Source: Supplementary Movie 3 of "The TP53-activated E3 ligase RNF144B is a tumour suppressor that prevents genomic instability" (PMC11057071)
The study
The authors reduce or remove RNF144B, a gene regulated by the transcription factor TP53, in mouse and human cells and examine growth, DNA repair and cell division. Cells with reduced p53 (TRP53 in mouse) and cells with a control shRNA are studied for comparison.

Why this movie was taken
It is part of the live imaging of dividing mouse embryonic fibroblasts (MEFs) that express the oncogenes E1A and HRasG12V. The cells here carry an shRNA against Trp53 (the figure using this assay names line MEF 1.01). They were held in G2 with the CDK1 inhibitor RO-3306 (15 µM, 18 h), then released by changing the medium just before imaging. DNA is stained with siR-Hoechst, the only marker described (grey). Single panel, confocal, 64x objective as stated, 37 °C, one image every 4 min according to the methods; 54 frames. No clock or scale bar is seen in the frames supplied, and the time between release and the first frame is not given.

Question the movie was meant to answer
How does the DNA of p53-knockdown cells behave as they go through mitosis after release from the G2 block?

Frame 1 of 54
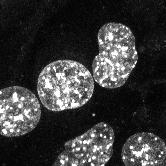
These fibroblasts, driven by E1A and HRasG12V and depleted of p53, are still in interphase or at the very start of prophase, since all five nuclei have smooth, closed borders and none shows separate chromosomes. siR-Hoechst binds AT-rich DNA, so the bright clumps are mainly chromocentres, where mouse pericentromeric satellite repeats from several chromosomes cluster, and the darker gaps are probably nucleoli.

RO-3306 kept CDK1–cyclin B inactive, holding cells with replicated DNA at the G2/M border. Washout normally lets CDK1 drive condensation, nuclear envelope breakdown and spindle assembly. Once every kinetochore is attached, the checkpoint frees APC/C to trigger sister separation. p53 is not needed for these steps, but it normally restrains cells with damaged or abnormal genomes, so its loss may let them divide. The movie tests how faithfully they then segregate their DNA.

The large round central nucleus has coarse clumps and DNA lining its rim, so it may be starting to condense, though chromocentres alone could give this texture. Its upper neighbour is deeply lobed and creased, perhaps from an earlier faulty division or from overlapping nuclei. A tiny DNA-positive dot lies outside the nuclei and could be a micronucleus or debris. Spindles and cell borders are unlabelled.

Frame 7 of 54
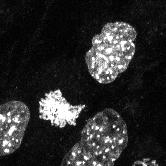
The large central cell has gone from prophase into prometaphase within about 24 min, confirming that its coarse texture in frame 1 was early condensation. Its chromatin first resolves into fine threads inside a still-round border. Between frames 3 and 4 that border disappears and the chromosomes draw together into about two-thirds of the earlier area, marking nuclear envelope breakdown. Reactivated CDK1 probably drives this by phosphorylating condensin, lamins and nuclear pore proteins, letting microtubules reach the kinetochores.

Chromosome arms then project around a compacting mass. By frame 7 it is uneven, with a pointed extension on one side and no clear metaphase plate. The extension could be chromosomes still congressing or an early sign of a multipolar spindle; the unlabelled spindle leaves this open. The small DNA dot comes to lie beside this mass and is then lost from view, so its fate is unknown.

The lower-right cell follows, its chromatin becoming threadlike as it leaves the field. At the opposite, upper-left corner, a third cell shows part of a bright, knobbly, borderless chromatin mass in frames 4–5, probably mitotic chromosomes, before it too leaves. The lobed nucleus changes outline but, like the other neighbours, stays in interphase, so release is not synchronous.

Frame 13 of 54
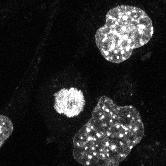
The mitotic cell completes congression and then, between frames 12 and 13, probably enters anaphase about 32–40 min after envelope breakdown. The pointed extension is drawn back within one frame, and a chromosome loop protruding at frame 9 is gone by the next, so both were probably congressing chromosomes; this weakens the multipolar reading. For the next three frames the chromosomes hold an oval rosette with arms splayed outward, as expected of a metaphase plate seen obliquely or nearly along the spindle axis.

Then, within 4 min, the arms vanish and the DNA becomes a smooth-edged disc with a slightly paler centre, about a quarter narrower than the rosette was long. Once separase cuts cohesin, kinetochores lead toward the pole and arms trail behind; viewed end-on, one sister set would look like this, with its twin above or below. Only one mass is visible, so plate rotation or mitotic exit without segregation remains possible.

The lobed neighbours change shape but keep their chromocentres and borders, so they remain in interphase.

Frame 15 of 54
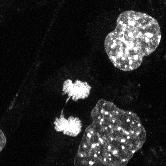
The cell has entered a two-way anaphase, but its sister chromosome sets remain joined by a DNA bridge. By frame 14 two sets of similar size lie apart, and by frame 15 they are only modestly farther apart, so most of the separation is quick. This rules out exit without segregation. The single disc in frame 13 may still have been a metaphase plate seen face-on, with the spindle tilting afterward, so anaphase onset is better placed between frames 12 and 14.

The bridge stays continuous and lengthens. In frame 14 chromatin on one set is drawn out toward it, suggesting pull on chromosome arms. Such a thread fits a dicentric chromosome, from misrepair or telomere fusion, or sister DNAs still catenated or incompletely replicated; siR-Hoechst cannot distinguish these. Loss of p53 probably lets cells with such defects keep cycling rather than causing the bridge directly, and the RO-3306 block may contribute.

The lobed neighbours remain in interphase.

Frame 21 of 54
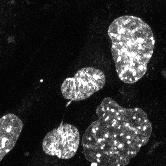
The daughters pass through telophase and rebuild nuclei while chromatin still links them. Over 24 min the dense, knobbly chromosome sets swell to about twice their area as larger, paler nuclei with smooth borders and a mottled interior. Falling CDK1 activity and phosphatases probably allow this decondensation and envelope reassembly.

The bridge thins as the nuclei move apart. Its middle is nearly lost at frames 17–18, but a faint thread spans the gap again at frames 19–20, so that loss was not a clean break; the strand was probably stretched near the detection limit or out of focus. By frame 21 two tapered stubs point toward each other, and a trace just above background still runs between them, so rupture by this point is unlikely. In other cells, trapped chromatin can delay abscission through Aurora B; cytokinesis is unlabelled here.

The upper daughter keeps the cleft its chromosomes had in anaphase, forming a lobed nucleus, which makes faulty division a plausible origin for the lobed neighbours. A DNA-positive dot becomes bright away from the bridge by frame 20; it was not seen leaving either daughter.

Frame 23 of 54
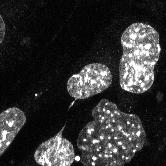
The daughters keep migrating apart, and their chromatin still behaves as if tethered. The two stubs lengthen while the gap between them hardly widens, and the lower nucleus is drawn into a cone with chromatin strands converging on its tip. These strands are new: two frames earlier the chromatin had no preferred direction. Snapped ends would be expected to recoil, and a trace just above background still lies along the line between the tips at frames 22–23, so an intact, very thin thread is the likelier reading. Motility forces probably supply the pull. In cultured human cells, DNA bridges visible by staining mostly outlast mitosis and persist for hours into interphase (PMC7347108).

The upper daughter gathers its mottled chromatin into brighter clumps, probably chromocentres re-forming, while keeping its cleft. The lower daughter becomes more fibrous.

The upper-right neighbour develops a waist within 8 min yet retains chromocentres and a closed border, so this is interphase nuclear deformation, probably by cytoskeletal forces. Lobing therefore need not record a faulty division, which tempers my earlier inference.

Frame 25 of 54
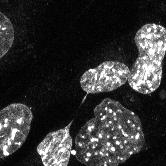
The sister nuclei still behave as one mechanically linked pair more than 40 min after anaphase. As the upper daughter migrates sideways, the lower daughter's tapered stub swings toward that same side of its nucleus, so the two stubs keep pointing at each other. A faint thread spans the gap in frames 24–25, close to background but lying on the line between the stubs, which strengthens the tether reading. The distance between the bases of the stubs hardly grows, so the sisters now shift together more than they separate.

The lower nucleus becomes angular, with chromatin strands running obliquely toward its drawn-out corner and now clearly aligned. This suggests tension passing through the bridge into chromatin and envelope; in other cells, nuclei joined by intact bridges are elongated along the bridge, and this requires LINC complexes, lamins and actomyosin (PMC12528419).

The upper daughter elongates, its cleft becomes shallower, and it comes up against the waisted neighbour. That neighbour's waist deepens while its border stays closed, as expected of interphase deformation. A compact, bright DNA-positive body lies between the lower daughter and the large lobed nucleus. It came into view from the field edge beneath the lobed nucleus, so it is not the earlier dot, which lay on the daughters' other side and is fading, and it was not seen leaving either daughter.

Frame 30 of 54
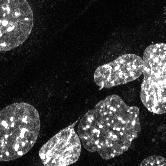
The chromatin tether between the sisters has probably given way near the upper daughter, roughly an hour after anaphase. A faint thread still joins the stubs through frames 26–28, and the upper stub stays long and straight. Then the stub loses about a third of its length by frame 29 and shrinks to a small hooked nub by frame 30, while the gap to its partner doubles. Shortening and loss of straightness are the recoil expected of a released strand, and were missing earlier. The large lobed nucleus now borders the strand's path, however, so a thread hidden beside it or out of focus remains possible.

The lower daughter has not relaxed. It still tapers into a stub aimed toward its sister, with strands converging on the tip, so most of the bridge may have stayed on this side, perhaps held by the cytoskeleton or by slow nuclear recovery. In other cells, broken bridges show little DNA damage during the first interphase; most damage to the stubs comes from abnormal replication at the next mitosis (PMC7347108). No damage marker is present here.

The upper daughter's chromatin gathers into rounder chromocentres as its nucleus overlaps the waisted neighbour, with no evidence of fusion. The DNA-positive body reaches the large lobed nucleus and becomes indistinguishable from its chromocentres.

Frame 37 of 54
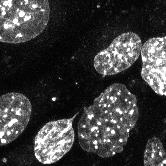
The sister nuclei now behave as two separate bodies, about 95 min after anaphase, which supports rupture of the bridge. The gap between their stubs widens further as the upper daughter moves off, and its nub stays tiny, slipping in and out of focus.

The lower daughter relaxes only partly: its cone fills out toward an oval by frames 35–37, as expected if pull eases and a maturing lamina can restore shape, but the nucleus remains elongated toward its tail. That thin, straight tail is not readily reabsorbed; it may be stiff or still anchored in cytoplasm. Its chromatin remains in parallel strands pointing toward the tail, as strongly aligned as before, while its sister has distinct clumps, so reorganisation is slower on this side.

The upper daughter separates cleanly from the waisted neighbour, confirming overlap rather than fusion. That neighbour's waist becomes shallower in the part still in view, so the deformation is probably reversible. Bright extranuclear DNA-positive dots reappear above the lower daughter without visibly budding from it, leaving debris as likely as micronuclei.

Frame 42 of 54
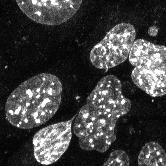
The lower daughter comes back under pull nearly two hours after anaphase, so the partial relaxation at frame 37 did not last. From frame 38 its tail reaches farther along the edge of the large lobed nucleus. Its pointed corner sharpens, and by frame 42 the oval is a teardrop again, with chromatin strands still converging on the tail. Its sister's nub grows into a thin filament facing the same gap.

This weakens my rupture reading: a thread could still cross above or below the lobed nucleus. Against that, the upper filament hooks by frame 42, as a slack end would, and no continuous strand is visible. The broken tail may instead be anchored in cytoplasm. Crowding is also growing: a large oval interphase nucleus closes in on the lower daughter's other flank until only a sliver separates them, so contact may contribute to the new shape.

The lobed nucleus folds more deeply and the right-hand neighbour's waist sharpens again, both with closed borders, consistent with ongoing interphase deformation. A small, round, mottled DNA body gradually appears beside that neighbour, probably a micronucleus or fragment coming into focus; its origin is unseen.

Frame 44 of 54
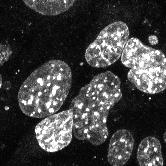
The lower daughter is squeezed between two neighbours, about two hours after anaphase, and its shape changes abruptly. At frame 43 the large oval nucleus touches one flank while the lobed nucleus touches the other, and the daughter is at its narrowest, a long cone with chromatin strands parallel to its tail. Four minutes later it is broader and rounder, still wedged between both nuclei, with a flattened side against the lobed nucleus and only a blunt corner where the tail was. Side pressure from these cells could narrow the nucleus and then push it toward its attachment, slackening the tail, so tension on the tail need not be the main cause. Its strands stay aligned, only slightly less than before.

Neither change shows bridge rupture. The sister's filament disappears by frame 43, before the narrowest shape, so a visible link to the sister was not needed; cytoplasmic anchorage or an out-of-focus thread could still act alongside the pressure. The remaining tail may be hidden by the lobed nucleus.

The upper daughter has a smooth lower border and DNA rimming dark rounded areas, probably nucleoli. The small mottled DNA body persists beside the waisted neighbour, making a micronucleus-like body more likely than passing debris.

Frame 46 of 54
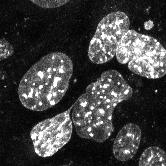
The lower daughter regains its pointed shape within 8 min as the crowding eases, so the rounding at frame 44 was brief. The oval nucleus draws back from its flank, leaving a clear gap by frame 46. The tail reappears at frame 45, running along the lobed nucleus's border, and by frame 46 the daughter is a teardrop again, with long, parallel chromatin strands running toward the tip. The attachment was therefore hidden or slack at frame 44, not lost. Its tip stays beside the lobed nucleus while its body extends away from it, as expected if a fixed attachment resists cell movement. The nucleus deforms and recovers as neighbours press and withdraw, suggesting elastic behaviour under both contact and pull.

What holds the tail is still unresolved: no strand is visible reaching the upper daughter, so either a cytoplasmic anchor or a hidden thread would fit.

The upper daughter's nucleus becomes more indented and overlaps the waisted neighbour again, without evidence of fusion. The mottled DNA body stays near that neighbour as it moves, which fits a micronucleus in the same cell, though cell borders are unlabelled.

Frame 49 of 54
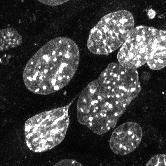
The lower daughter remains under steady tension about 140 minutes after anaphase, and its attachment does not depend on close contact with the lobed nucleus. The two nuclei move apart, mainly by frames 47–48, and a clear gap opens along the daughter's flank; the oval nucleus has also withdrawn, so crowding no longer explains the pointed shape. The tail stays straight across the gap, and a faint thread reaches toward the lobed nucleus's border by frame 49. A slack, broken end would more likely curl or retract, so something beyond the visible tip probably still pulls on it. The thread points broadly toward the upper daughter, making a hidden intersister bridge plausible again, but it fades before reaching that cell, so a cytoplasmic anchor remains possible.

The lower daughter's chromatin keeps its coarse parallel strands, as expected if sustained load delays a normal interphase arrangement. Its sister instead recovers a smoother oval outline, with no tail visible. The lobed nucleus also loses much of its waist, further evidence that interphase deformation is reversible.

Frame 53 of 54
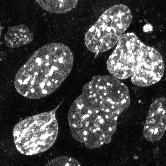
The sisters again look like the two ends of one tether, about two and a half hours after anaphase. From frame 50 the upper daughter regrows a small spike on its lower border, and by frame 53 it is a short filament aimed along almost the same line as the lower daughter's tail. Two independent anchors would be unlikely to line up so well, so my rupture reading at frames 30 and 37 now looks doubtful. No strand is visible in the open space between the tips, however, so a surviving bridge must be very thin or out of focus. Broken ends held along a persistent cytoplasmic connection would also fit.

The lower daughter's body rounds while its tail and parallel strands persist, suggesting that the load on the nucleus has eased but its chromatin has not yet rearranged. The upper daughter elongates and indents as its overlap with the deeply cleft neighbour disappears, again without fusion.

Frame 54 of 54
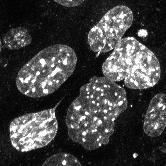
The sisters end the movie still bearing opposed chromatin tails, about 160 min after anaphase. The lower daughter's corner sharpens again and its straight tail reaches a little farther, pointing almost directly at the tip of its sister's filament. Inside the upper daughter, a curved chromatin strand now runs to that filament's base, as expected if pull is transmitted into the nucleus, although a fold in its envelope could look similar. This favours a persistent connection, but with no DNA visible between the tips, an ultrathin bridge and broken ends held in cytoplasm remain indistinguishable. The upper daughter touches or overlaps its cleft neighbour again, which shows nothing about fusion.

Overall, this p53-depleted cell aligned its chromosomes and entered anaphase, yet its sister genomes did not separate cleanly, and both nuclei re-formed with the defect. p53 loss probably permits such divisions; one cell, without a control here, cannot show that it caused the bridge.

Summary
CDK1 drives condensation and envelope breakdown; APC/C and separase then part the sister chromatids, and falling CDK1 activity lets nuclei re-form. None of these proteins is labelled, so siR-Hoechst shows only what the DNA does. Times run from frame 1 at 4 min per frame. In one p53-depleted fibroblast, the nuclear border disappears at about 8–12 min. Its chromosomes congress and hold a metaphase-like rosette, and anaphase begins at about 44–52 min. Two sets of similar size separate, but a DNA bridge joins them. By 80 min both have rebuilt decondensed nuclei with opposed chromatin stubs, and a trace just above background still spans the gap until about 108 min. The upper daughter's stub then shortens by 116 min as the gap doubles, suggesting rupture, but filaments later reappear. The lower daughter keeps a tapered, tailed nucleus; its sharpest shape change, at 168–172 min, comes while two neighbouring nuclei press on it, so contact as well as pull deforms it. At 212 min both still carry opposed tails with no DNA visible between. A second cell shows threadlike chromatin, and a third a condensed mass, as they leave the field; most neighbours stay in interphase.

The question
The movie answers partly. This cell condenses and congresses its DNA and enters anaphase (frames 1–14), but its sister genomes separate incompletely: a continuous bridge is visible in frames 14–15 and stays faintly detectable in most frames to about 28. Both daughters nevertheless return to interphase-like nuclei (frame 21 onward), keeping chromatin tails to frame 54. Such persistence is usual for visible bridges, which in cultured human cells last a median of about 10 h (PMC7347108). No lagging chromosome or micronucleus was seen arising from this division. Whether the bridge broke, and whether cytokinesis finished, is unresolved. Two other p53-knockdown movies of this paper also show faulty segregation, one a bridge that fragments and one multipolar divisions. Selected examples give no frequency, however, and without a control-shRNA movie the bridge cannot be attributed to p53 loss rather than E1A/HRasG12V, pre-existing damage or the RO-3306 block.

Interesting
The sisters re-form their interiors differently. The upper daughter shows rounded chromocentres by frame 30, whereas the lower gains parallel strands as it is drawn into a cone (frames 22–25) and keeps them to frame 54. In another p53-knockdown movie, bridged daughters are streaked while drawn out and look less so once they round up. Sustained tension may delay chromatin reorganisation. I am confident of the difference, less so of the cause. Cutting the tether by laser, with lamin and tubulin labelled, would test it; PICH or BAF staining could reveal an ultrathin bridge.

The large lobed nucleus has many chromocentres and a much larger outline than most neighbours, which could suggest polyploidy after a failed division. Its summed signal in this plane does not support that: it is lower than that of the dividing cell before mitosis or of the smaller, brighter waisted neighbour, so flattening probably explains much of its size. Confidence is low, because one optical section with saturated chromocentres is not a DNA measurement. Integrated DNA intensity through z-stacks, or chromosome FISH, would test ploidy.

The small DNA body near the cleft neighbour is mottled at frame 46 but bright and compact by frame 54. From frame 45 to 53 its area falls by about a fifth and its mean brightness rises by about a third, while its summed signal hardly changes, which fits compaction better than a simple change of focus. It could be a micronucleus whose chromatin collapsed after envelope rupture, or an apoptotic fragment. The change is clear, its meaning uncertain. An NLS reporter, cGAS, a membrane label and z-stacks would distinguish these.

